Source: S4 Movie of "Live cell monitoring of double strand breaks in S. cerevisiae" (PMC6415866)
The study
The authors use fluorescently tagged repair and checkpoint proteins to follow DNA double-strand breaks (DSBs) in living budding yeast, and test whether Rad52 or microtubules affect how several breaks in one nucleus are arranged.

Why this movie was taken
It is one of several movies of strain VE290, the RAD52 wild-type strain, in which galactose-induced HO endonuclease cuts three sites on three different chromosomes (2, 3 and 6). Filming was done 3 h after HO induction. Ddc2-GFP (green), the yeast ATRIP homolog and a checkpoint protein, gathers at broken DNA and marks DSBs as bright foci; whether this copy carries eGFP or its monomeric form is not certain. Single green channel, one panel, spinning disk confocal; z-stacks 0.5 µm apart, probably shown as maximum projections. The printed clock runs from 00:00 to 06:00 (read as min:s), 25 frames, so about 15 s apart. Scale bar 5 µm.

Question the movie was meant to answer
How do the number and position of Ddc2-GFP foci in a cell behave over several minutes?

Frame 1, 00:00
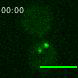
This budding yeast cell is coping with chromosomes that HO endonuclease has been cutting for three hours, at up to three sites on chromosomes 2, 3 and 6. From other work, nucleases strip one strand back from each broken end, RPA coats the exposed single strand, and Ddc2 brings the Mec1 kinase (yeast ATR) onto it. Mec1 signalling then holds the cell before anaphase, while Rad52 loads Rad51 for homology search. Many Ddc2-GFP molecules crowding onto long resected tracts make a focus, so a focus reports processed, checkpoint-active DNA rather than the cut itself.

Here Ddc2 is concentrated at two sites about 1.1 µm apart, close enough to share one nucleus, one clearly brighter than the other. With three possible cuts, the brighter focus may hold two clustered breaks, or simply more resected DNA; an uncut site or overlap in projection could also explain the count. Faint diffuse signal shows two rounded cell bodies of similar size, roughly 4 µm across, joined at a narrow waist, with both foci in one body and the brighter one within about 1 µm of the waist. That fits a large-budded, checkpoint-arrested cell with its nucleus by the neck, although the nuclear envelope and spindle are unlabelled.

The movie asks whether these breaks stay separate, merge or split over minutes in cells with Rad52.

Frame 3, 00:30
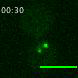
The two Ddc2-marked sites hold their arrangement over these 30 s. They neither merge nor split, and they stay about 1.1 µm apart with the same one brighter, each shifting by less than 0.1 µm, close to the limit of what can be resolved here. Motion in depth is lost if this is a projection.

The cell's diffuse signal meanwhile fades by about a fifth to a quarter, probably by bleaching of unbound Ddc2-GFP and of the cell's own fluorescence, whereas the foci lose less than a tenth. Near-steady foci are expected on this timescale. In other yeast work resection advances roughly 4 kb per hour (PMC2877739), so each end would gain only some tens of nucleotides of single strand in 30 s, too little to recruit noticeably more Ddc2. Individual Ddc2 molecules may still be exchanging on the RPA-coated DNA.

The limited movement suggests that both damaged regions are held by their chromosomes, neighbouring chromatin or perhaps the nuclear envelope. Broken DNA in yeast often becomes more mobile, but half a minute is too short to judge that here. If the brighter focus contains two breaks, they have stayed together so far.

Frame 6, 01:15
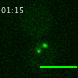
The two Ddc2-marked sites stay separate for another 45 s, so the broken regions seem to be held apart rather than actively clustering. They are still about 1.1 µm apart along the same axis. Both have shifted by roughly 0.1 µm in the same direction, and the faint outlines of the two cell bodies move the same way by a similar amount. The shared step is therefore mostly movement of the whole cell or the stage, not wandering of the breaks or travel of the nucleus inside the cell.

The weaker focus now looks closer in brightness to its partner. Resection is too slow to explain this in under a minute, and Ddc2 exchange is possible, but a small change in depth between optical sections or noise is more likely. This weakens brightness as a clue that the stronger focus contains two breaks. Its slightly elongated shape does not settle the matter either, because no third focus separates from it. The persistent foci indicate that Ddc2 remains on unrepaired, resected DNA.

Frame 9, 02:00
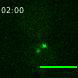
The cell keeps its two Ddc2-marked regions apart through 02:00, with no merging, splitting or third focus. Their spacing stays between about 1.05 and 1.15 µm along nearly the same axis, so Rad52 being present has not drawn these sites together over two minutes. Constraint by their own chromosomes and surrounding chromatin remains the likely reason, though motion in depth could be missed.

The weaker focus has dimmed over the last 45 s while its partner stayed bright, reversing the near-equal brightness at 01:15. Uniform photobleaching should dim both, so this is probably a depth shift between optical sections or noise, with a net loss of Ddc2 from that site also possible. Repair is not indicated, because the focus persists and earlier brightness has gone both ways. The brighter focus looks slightly notched, but only at the resolution limit, so whether it holds two clustered breaks is still open.

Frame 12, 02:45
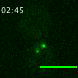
The cell still holds its two Ddc2-marked regions as separate, unrepaired domains, with no merging, splitting or new focus through 02:45. Both have moved together by roughly 0.1 µm, leaving their spacing at about 1.1 µm and their axis unchanged. The cell bodies' outlines keep pace with this step, which again points to drift of the whole cell or stage. Once that is allowed for, the damaged regions have hardly moved within the cell.

The brighter focus is now compact and rounded, so the notch at 02:00 was probably noise and should not count as evidence for two breaks inside it. Two breaks closer together than the resolution limit could still look like this. Both foci and the diffuse signal are slightly dimmer than at 02:00, by up to about a tenth, as gradual bleaching would produce, so no selective loss of Ddc2 from the weaker site is indicated. Continued Ddc2 retention is consistent with resected DNA still supporting Mec1 signalling, although these frames do not measure kinase activity.

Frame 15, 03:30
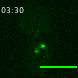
The cell's two Ddc2-marked regions again move as a pair, so their arrangement in the nucleus looks unchanged after 3.5 min. Both shift about 0.1 µm the same way, mostly in the last 30 s, while their spacing stays near 1.1 µm and their axis does not turn. The cell outline continues to drift in the same direction at about the same rate, so the nucleus itself seems to be staying in place by the neck. There is no sign of Rad52-dependent merging on this timescale.

At 03:30 both foci are stretched along the direction of that shift. Two sites elongating alike at once points to movement during acquisition or to image processing rather than to clustered breaks pulling apart inside either one. Shape therefore remains a poor guide to how many breaks each focus holds.

The weaker focus remains dimmer but persists, with changes no larger than its earlier flicker. Ddc2 is thus still retained at both sites, with no sign that either break has been repaired.

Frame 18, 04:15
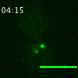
The cell keeps its two Ddc2-marked regions in the same arrangement through 04:15, still two foci about 1.1 µm apart on an unchanged axis, with each moving less than 0.1 µm. Their spacing has varied by only about 0.1 µm in over four minutes. In other work on a single HO break marked by Ddc2-GFP, also 3 h after induction, the break explored a confinement radius of roughly 0.8 to 1.0 µm relative to the spindle pole, tracked over 20 min (PMC12325611). These sites therefore look tightly confined relative to each other, though depth is not seen and four minutes is shorter. Resected ends may be anchored, perhaps at the nuclear envelope, or held in stiffened chromatin; the movie cannot say which.

The shared stretch seen at 03:30 has gone from the weaker focus and eased in its partner, supporting an imaging cause. Since 03:30 the weaker focus has lost about a fifth of its signal and the brighter about a tenth. Bleaching, with some shift in depth or noise, can account for this; a real loss of Ddc2 from the weaker site is possible, but the site still holds Ddc2, so completed repair is not shown.

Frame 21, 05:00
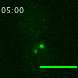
The cell still holds its two damaged regions in a fixed arrangement at 05:00. Both Ddc2 foci drift about 0.1 µm in the same direction, in step with the cell outline, and their spacing stays near 1.1 µm with no turn of the axis. The unchanged axis also suggests that the nucleus has not visibly rotated in the image plane. In other work, cytoplasmic microtubules and dynein can pull the nucleus of a G2/M-arrested yeast cell back and forth near the neck. Nothing of that kind appears here, because the foci keep their place relative to both cell bodies, so any such pulling was probably weak or balanced over this interval.

The weaker focus changes by only a few per cent over these 45 s, but it is now about a third dimmer than at the start, and the diffuse signal has lost about half. Its partner has also dimmed, by less. A gradual decline shared by foci and the rest of the cell fits bleaching better than repair at one site. The weaker focus looks slightly elongated, but no extra focus separates from it. Ddc2 remains at both sites, so neither repair nor merging is evident after five minutes.

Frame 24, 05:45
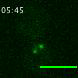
The cell keeps its two damaged regions apart to 05:45, with Ddc2 still at both, so nothing suggests completed repair or Rad52-dependent merging in nearly six minutes. The foci remain about 1.1 µm apart on essentially the same axis and shift together by about 0.1 µm, again following the drift of the whole cell.

This time the brighter focus dims abruptly, losing about a sixth of its signal in the last 15 s. That narrows the gap between the two, although it is still the brighter. Repair or gradual bleaching would be unlikely to lower one focus so suddenly, so a depth shift or noise is likelier, though brief Ddc2 loss cannot be excluded. Since both foci now flicker, brightness says little about how many breaks each holds. The faint haze beside the weaker focus has come and gone in earlier frames, is no stronger here, and is too diffuse to count as a third site; it may be unbound nuclear Ddc2. Whether the third HO site is uncut, hidden or clustered remains unresolved.

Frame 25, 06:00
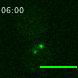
The cell ends the six minutes with its two Ddc2-marked regions still apart, about 1.1 µm from each other on nearly the same axis. The brighter focus has regained its intensity within 15 s while its partner is slightly dimmer. That quick recovery supports a depth shift or noise at 05:45 over repair or lasting Ddc2 loss, although rapid Ddc2 exchange cannot be excluded. The faint haze beside the weaker focus remains diffuse and does not resolve into a third break site.

Over the whole movie, the count of two and the spacing are stable, as expected if resected breaks keep Ddc2 and are confined by chromatin or an anchor. The foci drift by about 0.7 µm in all, but both cell bodies drift equally, so the breaks have stayed almost still within the cell and beside its neck. Both foci end about a quarter to a third dimmer and the diffuse signal about half, which fits bleaching rather than repair. Rad52 has not visibly brought these sites together, but its role cannot be judged from this cell alone. Any clustering of the third break could have happened before filming.

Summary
HO endonuclease cuts up to three chromosomes. From other work, nucleases then expose single-stranded DNA, RPA coats it, and Ddc2 brings Mec1 kinase there to sustain checkpoint arrest. Ddc2 foci therefore mark processed breaks, not the cuts themselves. The cell has two similar-sized bodies joined at a waist, with both foci in one body beside the neck, as expected for a large-budded cell arrested before anaphase.

From 00:00 to 06:00 the cell keeps Ddc2 at two sites, with no merging, splitting or lasting third focus. The sites stay about 1.1 µm apart, and their axis varies by only about 5°. The foci drift about 0.7 µm in one direction, but both cell bodies drift equally, so the breaks barely move within the cell. Both foci flicker (the weaker is closest to its partner at 01:15, and the brighter dips at 05:45 and recovers by 06:00) on top of a gradual decline of about a quarter to a third. The diffuse signal falls by about half, so bleaching is the likely cause. Ddc2 retention suggests that both regions remain unrepaired.

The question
In this cell, Ddc2 keeps two foci for six minutes, and their relative position barely changes: spacing is about 1.1 µm at 00:00, 01:15, 03:30, 05:00 and 06:00. Their position relative to the cell outline is also steady, to within a few hundredths of a micrometre.

The movie answers the question clearly for the visible focus count and in-plane position in this one cell, but only partly for the breaks themselves. Three cuts are possible, so one focus may hold two clustered breaks, or one site may be uncut or hidden. Motion in depth is probably lost in projection. This stillness is not general for the strain: in other movies of it, two foci change spacing and turn relative to each other within minutes (S5), one focus moves more than 2 µm from its partner and comes back (S8), or a single focus sits by the neck (S6). A rad52Δ cell (S2) shows at least three foci that rearrange. Single cells cannot establish a Rad52 effect, nothing here tests microtubules, and clustering could have finished before filming.

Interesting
1. The damaged regions hold still within the cell while the whole cell drifts. I am confident of this, because both cell bodies shift with the foci. Any pull on the nucleus by microtubules and dynein was therefore weak or balanced here, which contrasts with S8. A spindle-pole marker with nocodazole or dynein loss, in many cells, would show why some nuclei are quiet and others are not.

2. The two regions look tightly confined relative to each other, perhaps by anchoring at the nuclear envelope or stiff chromatin. Confinement radii reported for a single Ddc2-marked break, relative to the spindle pole, are much larger, about 0.8 to 1.0 µm over 20 min (PMC12325611). Confidence is moderate, because one projected cell is a small sample and S5 shows more motion. Three-dimensional tracking of many cells with a labelled nuclear pore, compared with uncut loci and anchoring mutants, would test this.

3. One focus stays brighter, with its partner at roughly half to three-quarters of its signal, which could reflect two clustered breaks, longer resection or simply depth. In other work, Rad52 foci from two breaks have about twice the volume of those from one (PMC7924958), so the first idea is plausible, but confidence in any cause is low given the flicker. Differently labelled arrays beside each HO site, together with strains carrying one or two cut sites, would show which breaks each focus holds. Photobleaching recovery would test whether Ddc2 exchange contributes to the flicker.

